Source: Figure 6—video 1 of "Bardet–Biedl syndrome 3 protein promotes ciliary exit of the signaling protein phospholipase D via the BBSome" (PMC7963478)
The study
The authors use the green alga Chlamydomonas reinhardtii to ask how the small GTPase BBS3 and the BBSome, a complex of Bardet–Biedl syndrome proteins, behave in cilia and how they affect the ciliary content of a signalling protein, phospholipase D. They combine mutants, tagged proteins, biochemistry and live imaging.

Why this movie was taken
It is the wild-type reference for a companion movie of the same tagged protein in the BBS3 insertion mutant clip1. The cells are strain CC-5325 expressing BBS5::YFP, a BBSome subunit fused to yellow fluorescent protein. It is a single grey-scale panel of total internal reflection fluorescence (TIRF) microscopy with a 100x objective; brightness reports BBS5::YFP. The elongated bright line is a cilium; its base and tip are not labelled. Imaging was at about 15 frames per second and playback is stated to be real time. No clock or scale bar is visible in the frames supplied.

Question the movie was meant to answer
How is BBS5::YFP distributed in the cilium of a wild-type cell, and how does its signal behave over time?

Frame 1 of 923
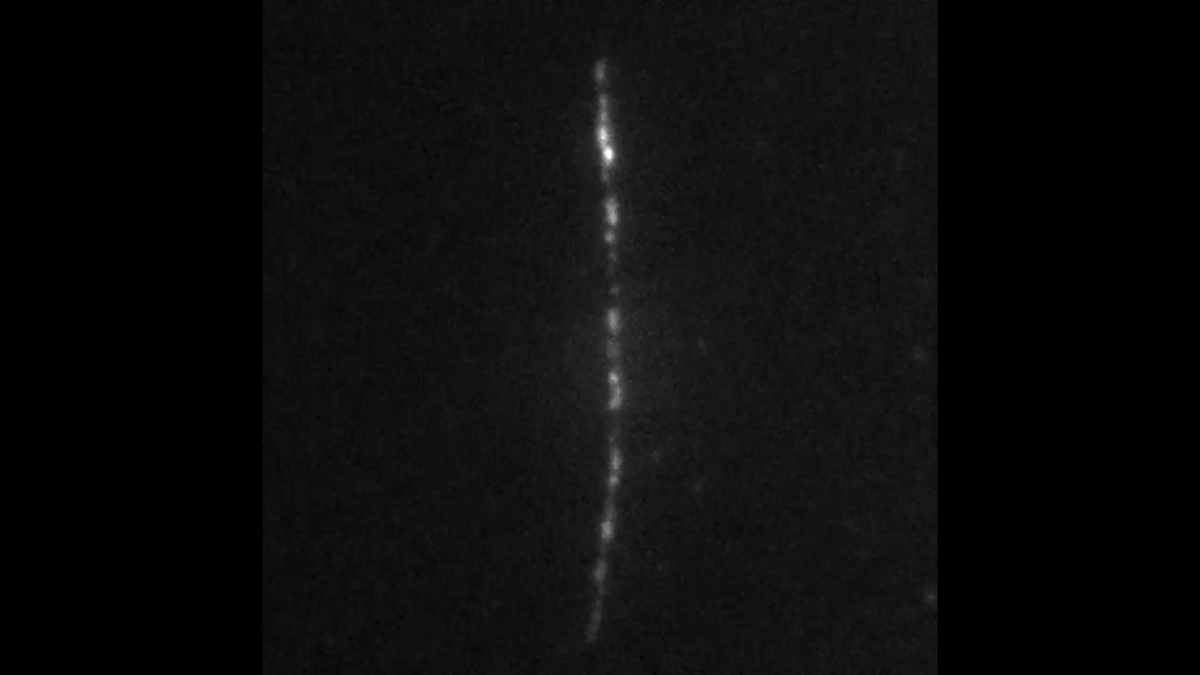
The BBSome is an eight-subunit coat-like complex that works in the cilium as a cargo adaptor. Known work shows that it rides on intraflagellar transport (IFT) trains: kinesin-2 carries them along the axonemal microtubules toward the tip, and dynein-1b returns them to the base. In *Chlamydomonas*, BBSome mutants accumulate phospholipase D in the cilium, so the complex normally helps export it. BBS3, an Arf-like GTPase, is thought to regulate BBSome membrane binding or trafficking. BBS5::YFP reports one subunit, and this wild-type cell sets the baseline for the clip1 mutant.

At this moment BBS5 lies along the whole visible line in discrete patches of unequal brightness separated by dim stretches, with the two strongest close together near one end. That pattern fits BBSomes clustered on trains rather than spread evenly through the membrane or matrix, and the brighter patches probably hold more complexes or overlapping trains. A soft haze lies across the middle of the line, as an out-of-focus cell body would; the line may therefore be two cilia pointing away from one cell, with their bases near the middle and a tip at each end.

Uneven contact with the glass could also modulate TIRF brightness, but that should stay fixed in place, whereas trains should travel. A single frame cannot show movement or its direction.

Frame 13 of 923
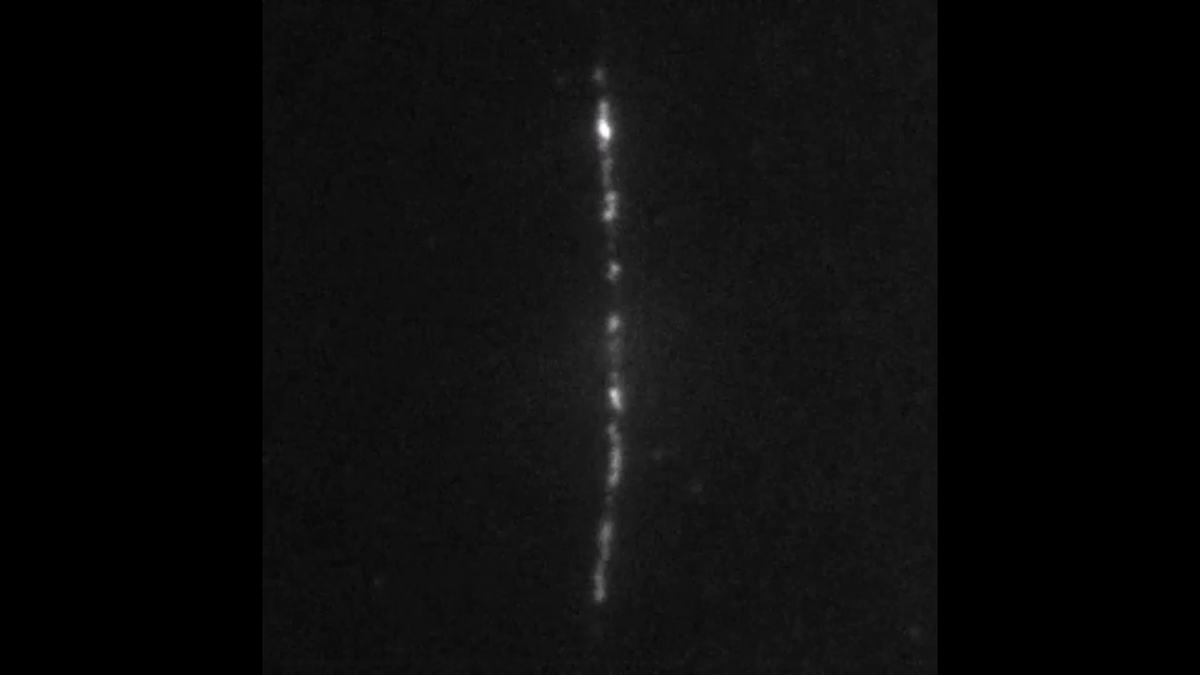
BBSome-containing clusters are moving in both directions along the first half while others hold position, as expected if they ride IFT trains. In about 0.4 s, a faint BBS5 particle advances from near the middle toward the end holding the strongest patches. A fainter one comes the other way, toward the middle, and the two meet as a single brighter spot, so that brightening is two trains passing rather than newly made protein. The inner of the two strongest patches also runs outward onto a fixed patch, whereas a neighbouring patch near the middle barely shifts. Such independent movement argues against drift of the whole line or fixed glass contact as the main cause of the pattern.

The clearest mover covers nearly 4% of the visible length. If the line is two cilia of about 11 µm each, that is about 0.8 µm, or 2 µm/s. This agrees with anterograde BBSome transport measured in *Chlamydomonas* with another tagged subunit, 1.98 µm/s (PMC5703605). The timing assumes about 30 file frames per second, because companion movies of this study store every camera image twice. Signal also drops at the far, dim end; BBSomes may have left, or that segment may have lifted from the glass.

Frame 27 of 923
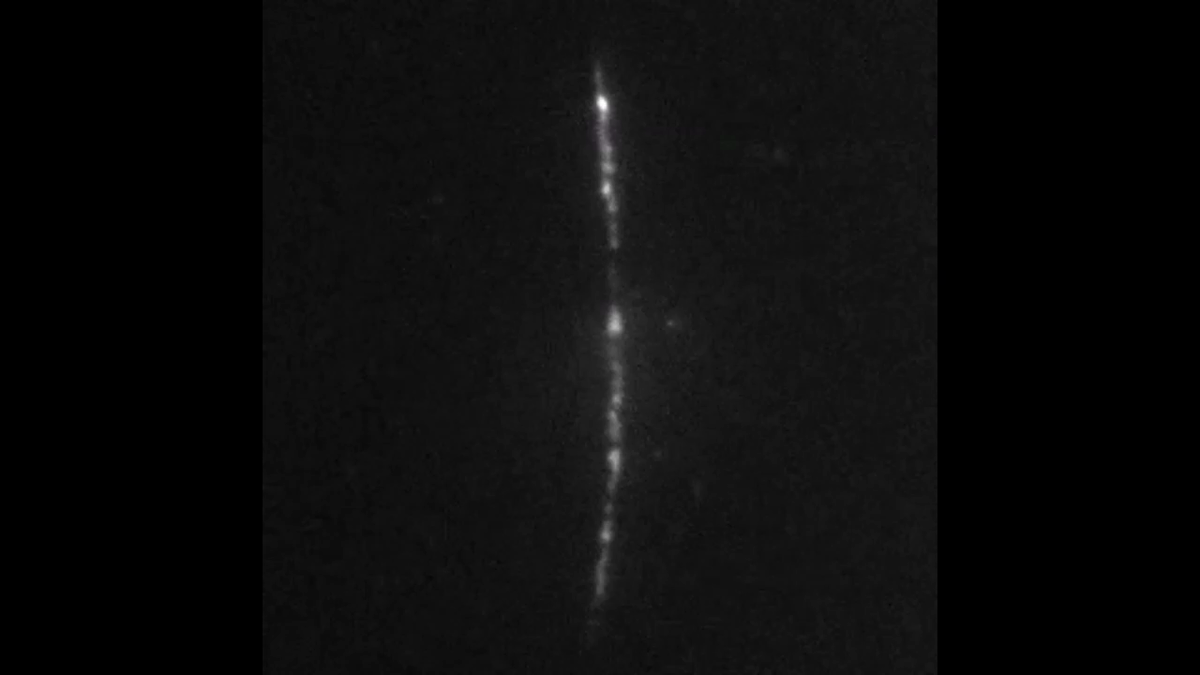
BBSome clusters in the first half keep travelling, most toward the end with the strongest patch, but one goes back. The leading patch advances about 5% of the visible length in just under 0.5 s, and the next cluster follows at a similar pace. The single spot formed earlier separates again: one member moves on toward the cluster ahead, while the fainter one continues toward the middle and reaches the fixed patch there, leaving a dim gap. Two trains crossing explains this better than fusion and splitting, and the inward one is probably a retrograde train carried by dynein-1b, since it moves nearly twice as fast.

The brighter patch near the middle stays put, so the line as a whole is not sliding. It could mark BBSomes pooled near a ciliary base or a paused train; other work shows that IFT trains can pause when their membrane cargo sticks to the surface (PMC3679542). In the other half, one compact patch fades as part of it moves away from the middle, so outward traffic probably runs there too.

The outward pace is about 2 µm/s for a combined 22 µm, which is ordinary IFT speed.

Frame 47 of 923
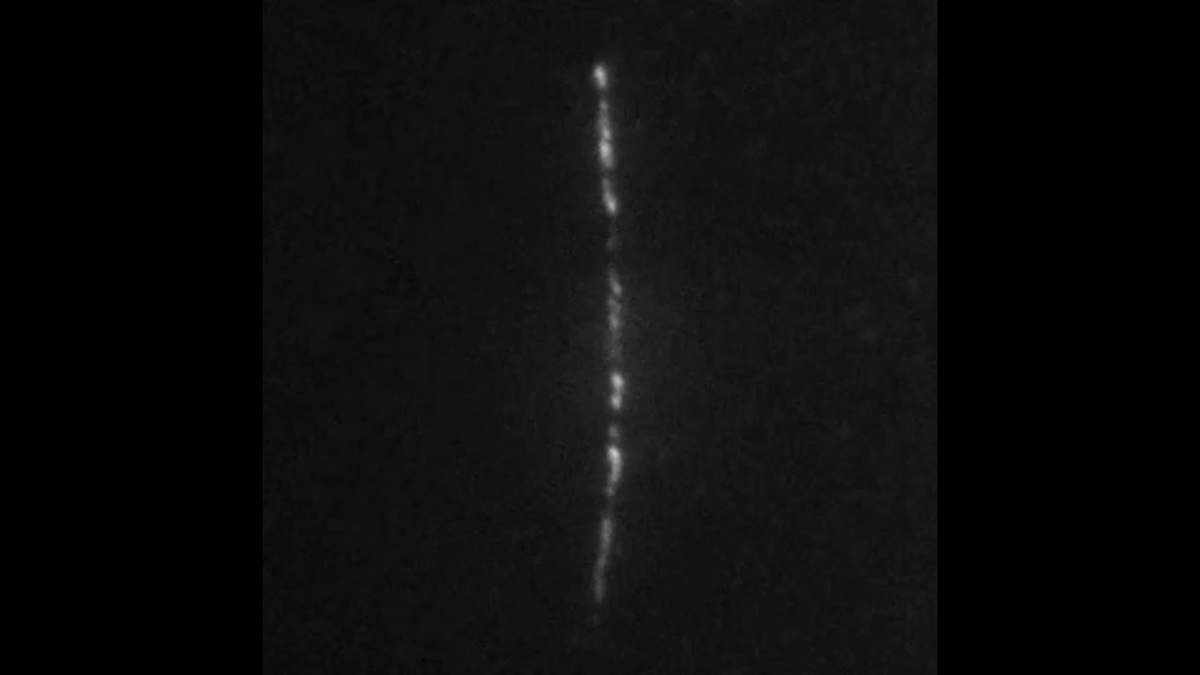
The BBSome clusters in the first half move outward one behind another, and the leader is now reaching the end. The leading BBS5 patch advances about 6% of the visible length, then slows, dims and broadens at the extremity. The next two clusters travel a similar distance in roughly 0.7 s. The leader's slowing probably marks arrival at a tip, where trains are remodelled; lift from the glass could also cause the dimming.

The fixed patch near the middle brightens, stretches and sends out a pair of dimmer spots toward this end. It still holds signal afterwards, so it behaves like a store from which trains leave rather than a single paused train.

In the other half, one train runs outward and meets a fixed patch, while a new bright cluster gathers beside the middle. The outward pace stays near 2 µm/s for a combined 22 µm.

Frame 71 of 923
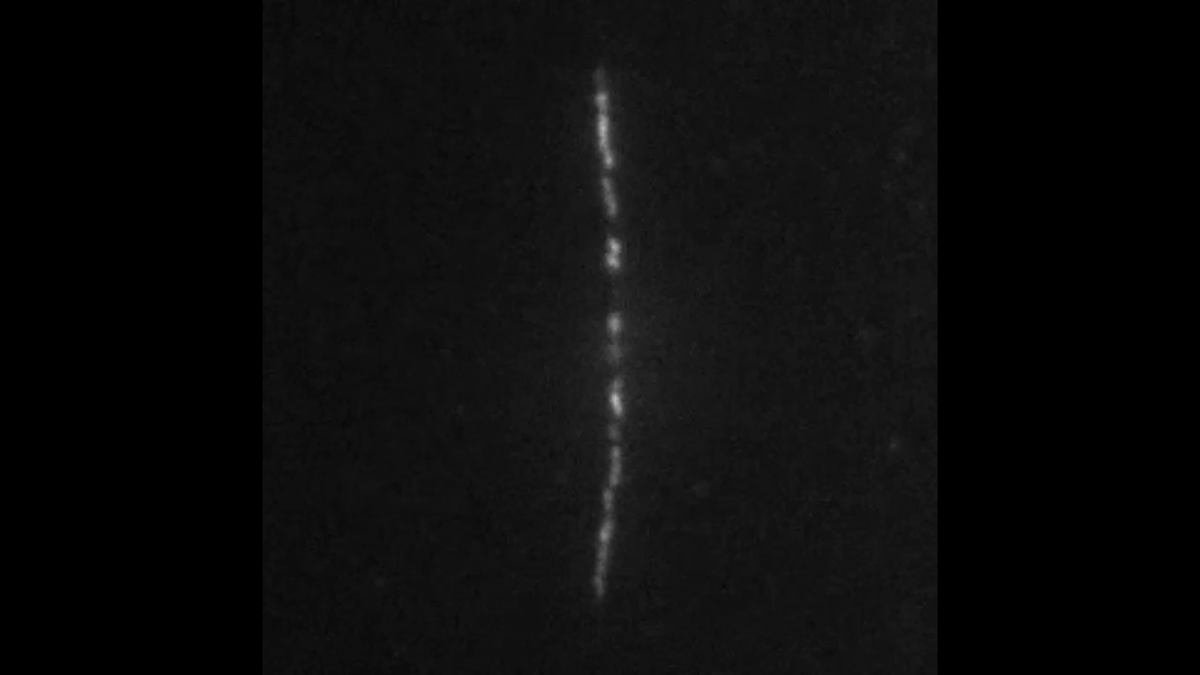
BBSomes disappear from view at the end the leading train reached, while the trains behind keep coming. The terminal BBS5 patch switches off and on before it fades, over about 0.8 s, which fits brief lifting of the tip from the glass; turnover of the train there may add to it. The following trains continue outward at an even pace, although their signal weakens and spreads as they cross the outer part of this half, so they have not stalled.

The pair of BBS5 spots that left the fixed patch near the middle travels about 7% of the visible length in 0.7 s, opening a dim gap behind it. The patch itself holds position, so store and departing train are now clearly separate.

In the other half, the cluster beside the middle moves out and overlaps a fixed spot, while the train ahead of it continues toward the far end. Traffic therefore runs away from the middle on both sides. The pair's pace is roughly 1.9-2.3 µm/s for a combined 22 µm, typical of kinesin-driven IFT.

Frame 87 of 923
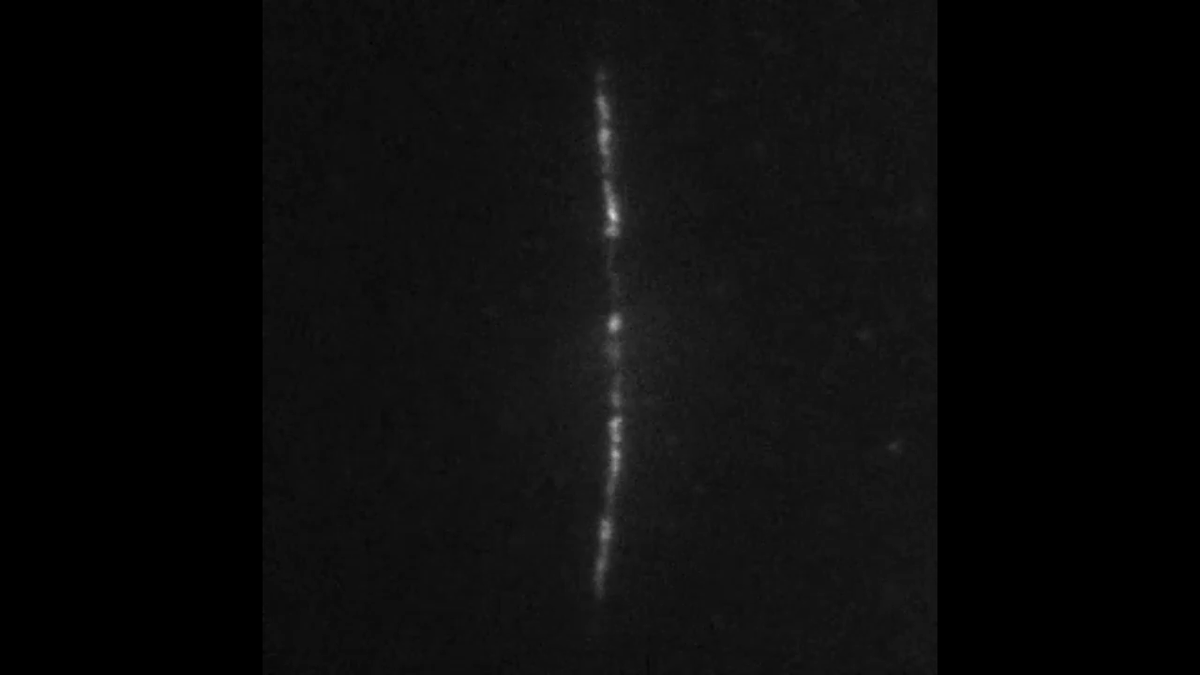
BBSome clusters now plainly travel away from the middle in opposite directions. The BBS5 pair advances about 6% of the visible length in roughly 0.5 s and closes up against the signal ahead. In the other half, a bright cluster moves about 4-5% toward the opposite end and catches up with a stationary patch, while the patch beside the midline stays put.

Outward movement from a fixed centre, with the diffuse haze around it, is strong support for two cilia lying end to end with the cell body above the middle, since a *Chlamydomonas* cell can lie with both cilia spread on the glass. The fixed patch then marks BBSomes pooled near a ciliary base, outward movers are anterograde, and both ends are tips. A faint spot near the first half's tip also moves inward, faster than the outward trains, and is probably a retrograde train.

For a combined 22 µm, the outward speed is about 2.1-2.4 µm/s, as expected for kinesin-2. One cilium with unusual bidirectional traffic is now unlikely, although no landmark is labelled.

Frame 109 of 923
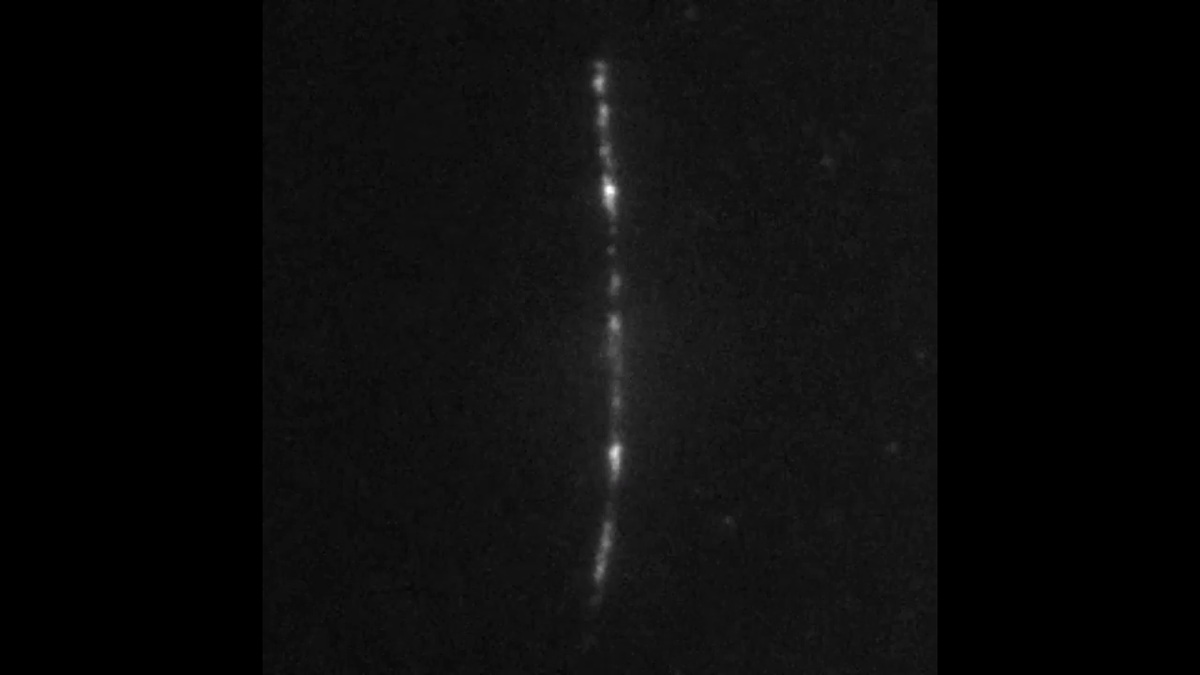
BBSomes continue to move outward in both cilia, and the tip segment that had faded is visible again. That segment lights up along its length at once, before the trains behind have arrived, so renewed contact with the glass is its likeliest cause; over the 0.7 s, trains then move into it as a row of distinct spots.

Behind them, the pair bordering the dim gap merges, compacts and brightens as it crosses a place where earlier trains also brightened. In the gap, two small BBS5 spots move in opposite directions: one leaves the edge of the fixed patch near the middle, and the other comes inward at nearly twice its speed, until they overlap. The inward one is probably a retrograde train, so BBSomes are returning toward the base while others are sent out.

In the other cilium, the moving cluster runs onto a stationary patch and the two read as one bright spot. Anterograde speed remains about 2 µm/s for a combined 22 µm.

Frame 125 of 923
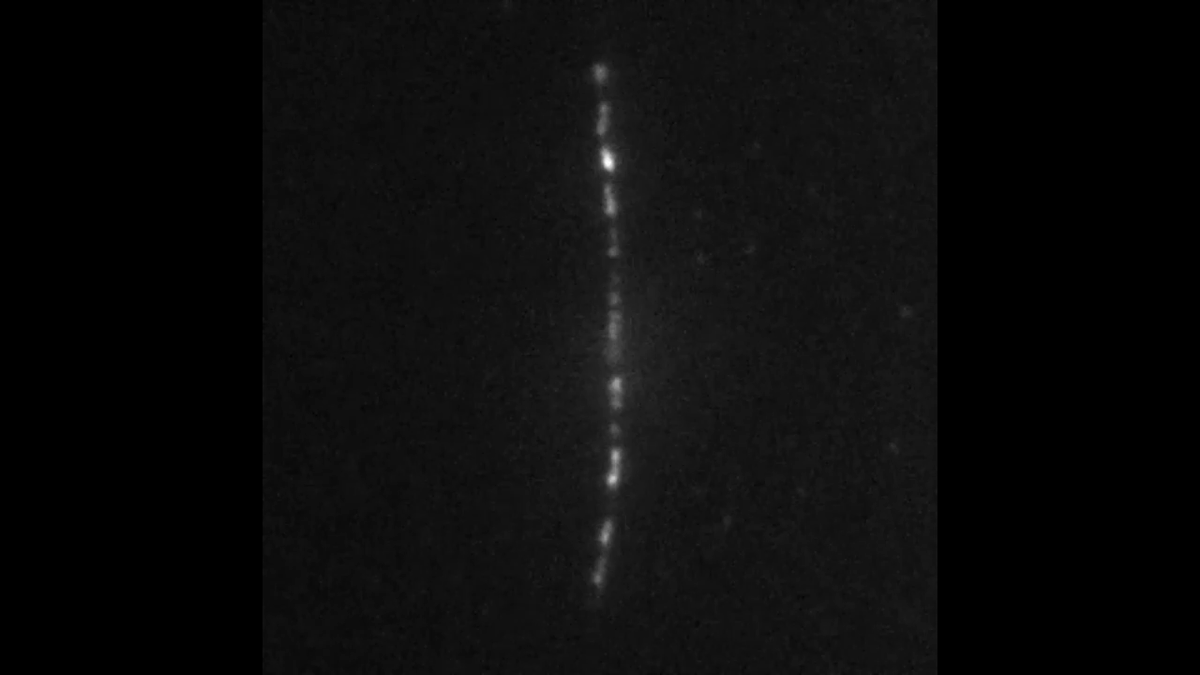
BBSomes are carried outward at a steady, shared pace in both cilia, as expected of separate trains driven by the same motor. In about 0.5 s, the brightest BBS5 cluster and a smaller spot well behind it each advance 5-6% of the visible length, keeping their spacing. Fainter spots follow the leader, and spots at the tip consolidate into one, so BBSomes may be collecting there. In the other cilium, the bright cluster advances by nearly 5% and stretches into a pair.

Near the centre, a small spot leaves the fixed patch at a similar pace and the patch dims. The inward spot that it meets separates from it and fades toward the base, probably completing a return trip. A second patch condenses across the midline and then holds position, which supports paired basal pools, one per cilium.

For a combined 22 µm, the outward pace is about 2.1-2.4 µm/s with no obvious pause, so these trains are moving at normal IFT speed.

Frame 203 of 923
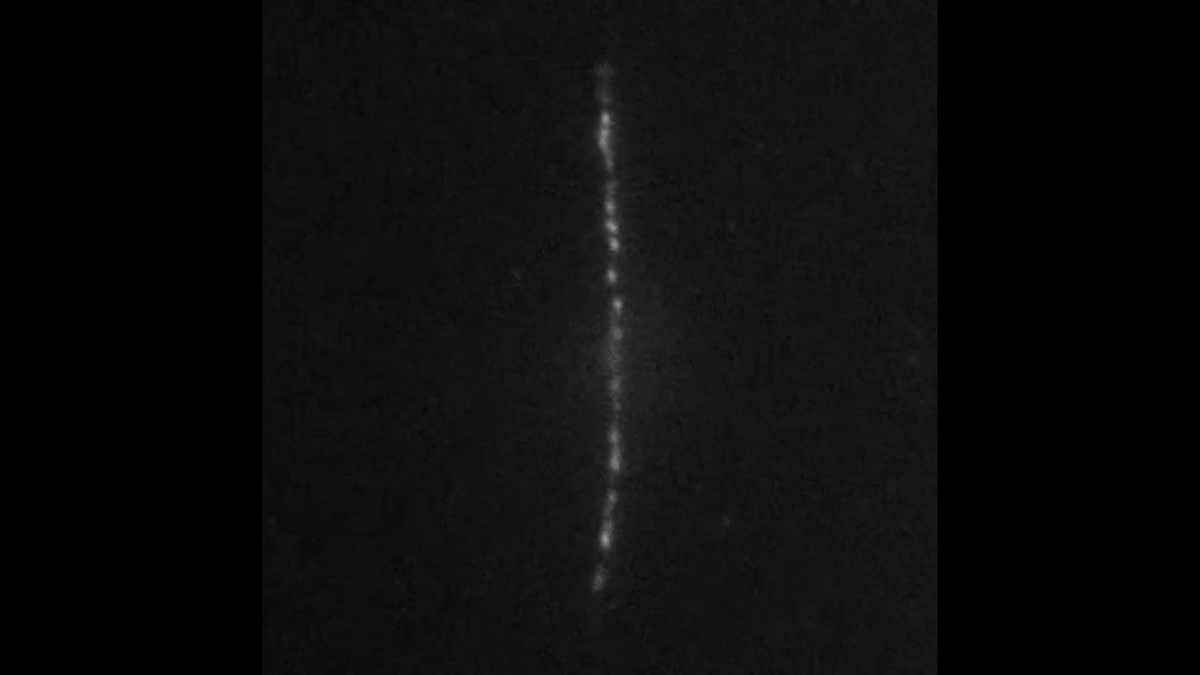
BBSomes keep leaving the centre in successive packets and reach the distal part of the cilium, as expected for IFT cargo. The brightest BBS5 cluster runs outward as one compact spot for about 1.7 s and is lost near the tip, where the terminal segment has gone dark. The dimmer pieces seen after that are the trains behind it, so it need not have broken up; its BBSomes may have turned over at the tip or simply left the illuminated layer there.

Behind it, a pair of small spots crosses the formerly dim gap, covering about 9% of the visible length in 0.9 s with its spacing intact. Two more follow from the centre, leaving a row of separate trains. For a combined 22 µm, that is about 2.2 µm/s, favouring continuous anterograde transport from a basal pool.

Fainter spots run inward from the distal part between these trains and are probably retrograde, though each is hard to follow where it crosses brighter outward traffic. In the other cilium, a packet waits beside the midline for about a second before moving out, and trains ahead of it continue toward the tip.

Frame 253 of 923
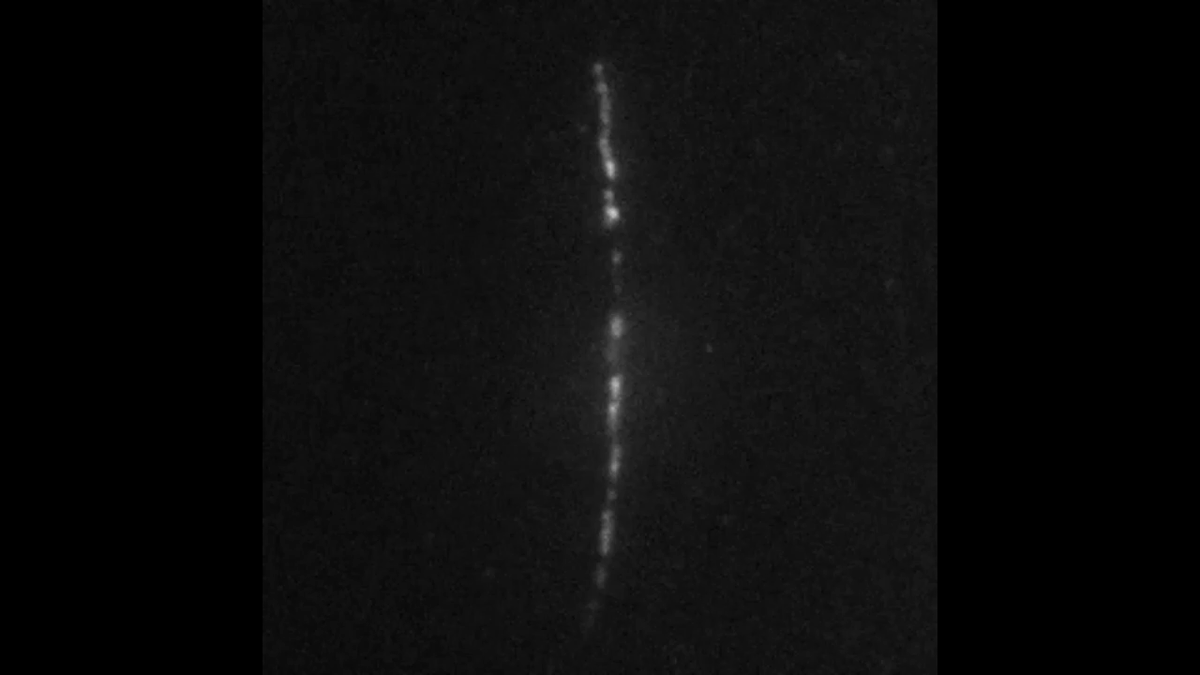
BBSomes keep streaming outward while the central pools hold signal, and some now clearly come back. A train of BBS5 leaving the centre covers about 16% of the visible length in 1.7 s with no resolved pause, and others follow it. For a combined 22 µm that is about 2.1 µm/s, so kinesin-driven transport still fits. Against this traffic a spot moves inward through the same stretch at about 3 µm/s and reaches the base, as dynein-driven retrograde trains do; known BBSome return runs at 3.2 µm/s (PMC5703605).

Two BBS5 patches on either side of the midline brighten and hold position within the diffuse haze. The patch facing the other cilium then stretches and resolves into two as a train departs outward. Paired pools loading trains for two cilia therefore look likely, though no base marker confirms it.

Midway along the first cilium, successive trains brighten and slow slightly at nearly the same place, while fainter signal lies before and beyond it. Closer contact with the glass there would brighten them, and brief adhesion could slow them, so spot brightness is not a simple count of BBSomes. The tip segment reappears almost at once, probably by touching the glass again. In the other cilium, a train reaches the extremity and its signal fades.

